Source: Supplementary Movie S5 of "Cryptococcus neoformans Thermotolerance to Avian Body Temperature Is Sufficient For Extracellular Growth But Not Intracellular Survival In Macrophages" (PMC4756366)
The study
The authors isolate monocyte-derived macrophages from chicken peripheral blood, let them phagocytose the fungal pathogen Cryptococcus neoformans, and follow the yeast by time-lapse microscopy, comparing bird body temperature (42 °C) with lower temperatures.

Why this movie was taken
It follows individual yeast cells inside avian macrophages over many hours. The yeast is strain H99GFP, which expresses cytoplasmic GFP (green); the authors use the GFP signal as a readout of yeast viability. The macrophages are unlabelled and seen by phase contrast (grey). Single panel, phase contrast and fluorescence merged, 20× objective. Letters a, b and c mark three cryptococcal cells to be followed. Frames are 1 h apart, 13 frames in all; no clock or scale bar is seen in the frames supplied. The movie legend does not give the temperature, but the related figure is headed 42 °C. The normal cryptococcal cell diameter is given as 3–5 µm.

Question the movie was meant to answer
What happens to each of the three intracellular yeast cells over time, in GFP signal, size and number, and do they behave alike?

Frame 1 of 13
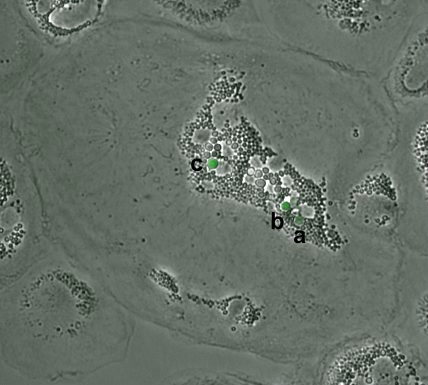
A very large, thinly spread chicken macrophage holds the three followed yeast cells in its crowded centre, among hundreds of round vesicles, probably lysosomes, lipid droplets and other vacuoles. The smooth patches between them could be several nuclei, which would make this a fused giant cell, or large vacuoles; phase contrast alone does not settle it. The broad sheet around this centre is almost free of vesicles.

Macrophages normally enclose *Cryptococcus* in a phagosome, acidify it and attack the yeast with hydrolases and oxidants. In mammalian macrophages the fungus often withstands this, budding inside the phagosome and sometimes leaving alive. Birds add heat: 42 °C, probably the temperature here, lies above what this yeast usually tolerates for growth. The movie therefore asks whether each cell survives, grows or is killed.

The yeast cells already differ. Cell c is the largest and brightly GFP-positive, b is bright but smaller, and a is dim, with another faint patch of GFP beside b. Because GFP is cytoplasmic, strong signal suggests an intact cell, while a's weak signal may mean that it is already damaged, although lower expression or a different focal depth could also explain it. No bud is clear on any of them.

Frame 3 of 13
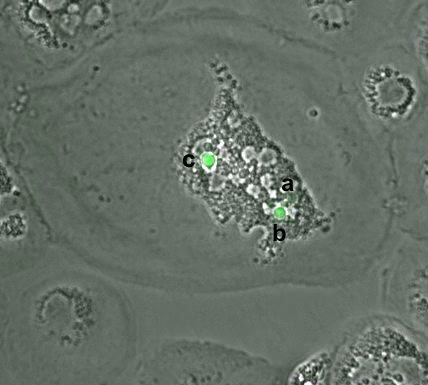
The yeast cells are diverging inside the same macrophage. GFP strengthens in both c and b, already within the first hour, while a fades to a faint patch that loses roughly a third of its signal over the two hours. One exposure change could not push them in opposite directions, though the blurrier vesicles show that focus has shifted, so small differences mean little. Cells b and c have probably kept intact membranes and their cytoplasm, whereas a may be losing or degrading its GFP. None has clearly budded: b and c look slightly wider, but in the same proportion, so growth cannot be separated from focus. Cell a now lies on b's other side, where the second faint patch was, so its identity is less certain than that of b and c.

The macrophage is also gathering its organelles. The outlying vesicle clusters draw inward and the arched one joins the crowded centre, probably pulled along microtubules by dynein. This could bring lysosomes closer to the yeast, but no fusion with their phagosomes is visible. The bright rim around c may be a roomier phagosome, or partly a phase halo.

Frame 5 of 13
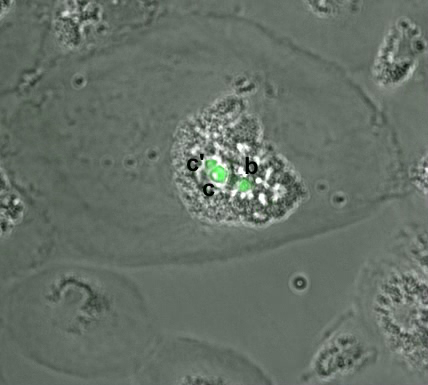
Cell c has survived the macrophage and is now dividing inside it. It first enlarges over one hour while staying strongly GFP-positive; by the next, a smaller GFP-positive cell, c′, sits against it. That order, growth and then a bud, fits the yeast cell cycle, and the bud's GFP suggests that it inherited living cytoplasm. The neck is not resolved, and the mother and bud probably share one phagosome. If the chamber is at 42 °C, neither heat nor host attack has yet stopped c.

Cell a goes the other way: still a faint patch beside b after one hour, it can no longer be identified. It has probably died and its GFP been degraded, though the shifted focus could hide a weak remnant. Cell b stays single and GFP-positive, its brief brightening not sustained.

The macrophage packs its vesicles into a rounder mass and carries b much closer to c, consistent with continued inward transport of phagosomes.

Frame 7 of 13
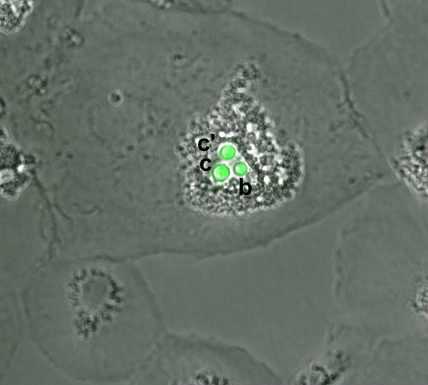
Cell c has completed a division inside the macrophage. Its bud c′ swells to about four fifths of the mother's diameter within the first hour while still touching her, and by the second hour a clear gap separates them. That fits cytokinesis, in which a septum closes the neck and wall-digesting enzymes free the daughter. Both stay strongly GFP-positive, so one surviving yeast has probably become two viable ones. Cell b remains intact and GFP-positive without budding, yet it appears about 1.4 times as wide as two hours ago. Because c's own diameter changes little meanwhile, focus alone does not explain this, and b has probably grown.

During the second hour b also comes to lie beside c and c′, within one pale zone free of vesicles. The macrophage may have fused their phagosomes into a roomier compartment, or merely pressed separate ones together; no limiting membrane is resolved, and phase halos exaggerate the clearing.

Cell a shows no GFP even when the vesicles come into sharper focus, which strengthens the case for its loss. The macrophage stays broadly spread, with no sign of lysis or yeast escape.

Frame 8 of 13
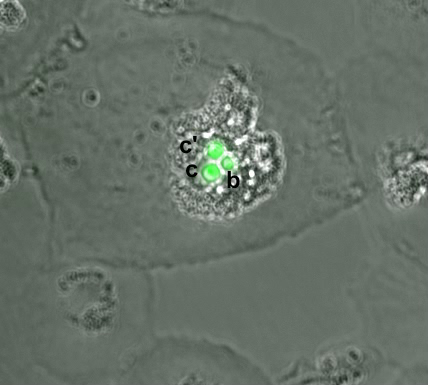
The three remaining yeast cells persist unchanged inside the macrophage. Cells c and c′ stay full-sized and strongly GFP-positive, with no new bud on either an hour after they separated, so both products of the division probably remain viable. Cell b is still single and the smallest of the three. It looks slightly narrower and paler, but the difference is about a tenth and the whole view has gone softer, so it is no evidence of damage or of lost cytoplasm.

The macrophage keeps the three together at nearly the same spacing as an hour earlier, so nothing suggests that they have been pressed closer or have begun to disperse. The pale zone around them is less distinct, which the softer focus could explain, so whether they share a phagosome stays open. Its vesicle mass reshapes, developing a deep notch between two lobes. A neighbour with no visible yeast also rearranges its vesicles, from a ring to an open arc, so such movement need not be a response to infection.

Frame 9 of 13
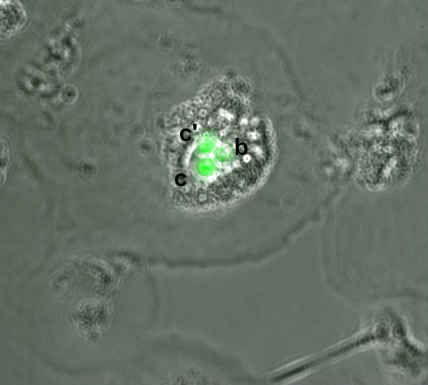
All three yeast cells hold their GFP inside the macrophage. This is the least focused view so far, and b, which looks paler and less crisp than c and c′, has its signal spread over a wider area rather than lost. Its paleness is therefore better explained by b lying out of focus than by GFP leaking out, being quenched by acid or being degraded, and its apparent width is not evidence of swelling. Neither c nor c′ shows a bud two hours after separation, though a very small one could be hidden, so they remain probably viable but are not visibly dividing again.

The macrophage keeps all three together as its vesicle mass compacts and the deep notch largely closes. A pale band now surrounds the trio, with a bright crescent flanking c and c′ opposite b. That fits one shared phagosome, although a phase halo could produce the same edge. The broad cell sheet persists, with no sign of lysis or yeast escape.

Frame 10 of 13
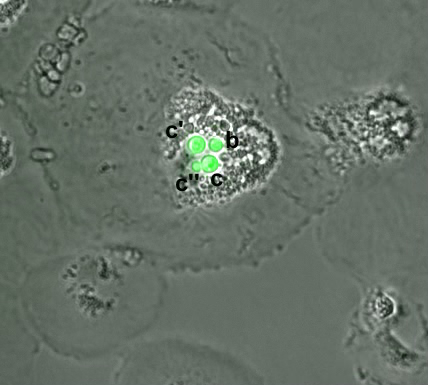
Cell c begins a second round of division inside the macrophage. A small GFP-positive bud, c″, a little over half its mother's diameter, now sits against c, about five hours after c′ was first seen. Its size suggests rapid growth within the hour, though a tiny bud could have been hidden in the previous, blurrier view. Cell c has therefore probably kept its cell cycle running despite host attack. Its first daughter, c′, is now as wide as c and strongly GFP-positive but shows no bud of its own.

Cell b, in sharp focus, is round, crisp-edged and clearly GFP-positive, as expected of an intact cell. It remains smaller than c and c′ and has not budded, so it is probably alive but not dividing.

The macrophage's vesicle mass opens beside c′ and c″, leaving the yeast nearer its edge. The surrounding sheet remains spread, with no sign of lysis or yeast escape.

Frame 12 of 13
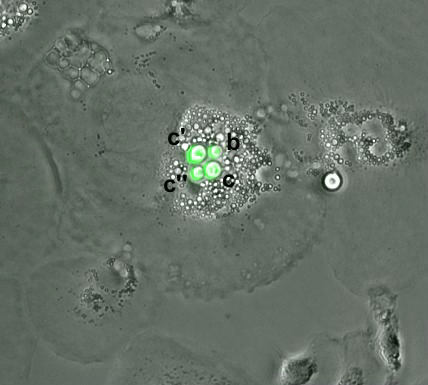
Cell c is completing the growth of its second bud inside the macrophage. Over two hours c″ enlarges from a little over half of c's diameter to most of it, roughly b's size, while still touching c. Separation is not visible, so cytokinesis may be unfinished; c′ had a clear gap from c two hours after it was first seen. Continued growth and GFP suggest that c still supplies its bud with living cytoplasm. Cell b also keeps GFP without budding, and c′ remains bud-free five hours after separating, so survival does not guarantee prompt division.

The GFP seems to spill past the yeast outlines, but it shifts the same way in all four cells at each time, indicating misregistration or movement between exposures, not leakage.

The macrophage loosens its vesicle mass beyond b and c, opening a bay in the last hour, while vesicles again flank c′ and c″, so the yeast are not visibly leaving. Its thin sheet stays spread.

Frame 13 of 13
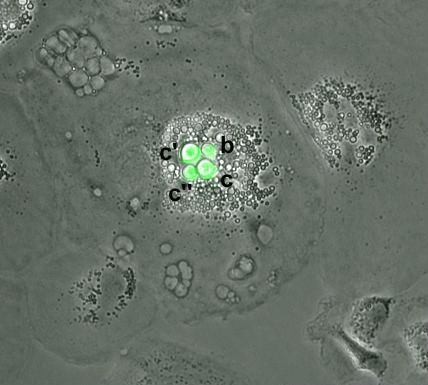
The infection ends with four GFP-positive yeast cells still inside the macrophage: b, c, and c's two buds. c″ has grown little if at all this hour and still touches c, so I cannot tell whether they have separated. Neither b nor c′ has budded. GFP now fits the cell outlines more closely, supporting misregistration rather than leakage in the previous frame.

The macrophage closes its vesicles around c″, and large pale vacuoles, some clustered like grapes, now appear in its sheet. These may be swollen macropinosomes or endosomes, perhaps a stress response. A similar cluster seen earlier lies far from the yeast but possibly within the same sheet, because the border between the cells is unclear there, so it does not show whether infection is needed. The margin remains spread, with no lysis or yeast escape.

The three original yeast cells met different fates in one host: a lost its GFP and was probably killed, b persisted undivided, and c enlarged and budded twice about five hours apart. In rich medium this species forms buds about every 75 minutes (PMC5137879) and strain H99 doubles in about two hours (PMC5276861), so c is slowed, probably by heat, host attack or both.

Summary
A spread chicken macrophage holds the yeast among its vesicles, where host attack, and heat if this is 42 °C, compete with fungal growth. At 0 h, c and b carry clear GFP and a is dim. By 2 h, a is a faint patch beside b, and by 4 h it can no longer be identified. Cell c enlarges, to about 1.6 times its first diameter by 4 h, and carries a bud, c′, at that time; by 6 h a gap separates them, consistent with completed cytokinesis. A second bud, c″, appears at 9 h and reaches most of c's diameter by 11 h, still touching c at 12 h. Cell b never buds but keeps GFP and widens about 1.4-fold, mostly between 3 and 6 h.

Meanwhile the macrophage compacts its vesicles and brings b next to c by 6 h, mostly between 3 and 4 h, probably by microtubule transport. Whether their phagosomes fused is unresolved. Its sheet stays spread, and large vacuoles fill parts of it by 12 h. I see neither lysis nor yeast escape.

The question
The three yeast cells do not behave alike. Cell a loses its GFP (frames 1–5) and was probably killed; the authors call it killed and degraded. Cell b remains single and GFP-positive throughout, looking paler in frames 8–9 only because of focus. The authors call it unchanged, which fits its GFP and number, although it ends wider than it began. Cell c stays GFP-positive, enlarges and buds twice (c′ in frame 5, c″ in frame 10), so four GFP-positive cells remain in frame 13.

The movie answers clearly for the fates and number of b and c, but only partly overall. Cell a's identity was uncertain from frame 3, GFP loss is not direct proof of death, and without a scale bar sizes are only relative.

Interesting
1. Cell b widens about 1.4-fold between the similarly sharp frames 2 and 10 without budding, and c′ comes to match or exceed c yet never buds, while c buds again. Growth may have become uncoupled from division. Warm culture is known to produce enlarged, G2-arrested *C. neoformans* cells (PMC3642078), and unbudded G2 arrest is a general stress response of this yeast (PMC8510536). I am fairly sure of the growth and unsure of the cause. Nuclear and septin markers, DNA content and capsule staining at 37 and 42 °C would test this.

2. A short point with some GFP projects from c in frame 4, and a similar one seems to lie opposite c′ in frame 6, so it is probably not c′ itself. It could be a stalled bud, a wall protrusion or a vesicle pressed against the phagosome; confidence is low. Frames every few minutes with a cell-wall dye would separate these.

3. Grape-like clusters of large pale vacuoles enlarge late, away from the yeast. They could be macropinosomes or swollen endosomes, from infection, stress or culture conditions. In mouse macrophages a massive vacuole follows yeast expulsion (PMC1988836), but no expulsion is seen here. The vacuoles are clear; their identity, and whether the earliest cluster belongs to this host, are not. Fluid-phase dextran, LAMP1 labelling and uninfected controls at both temperatures would help.

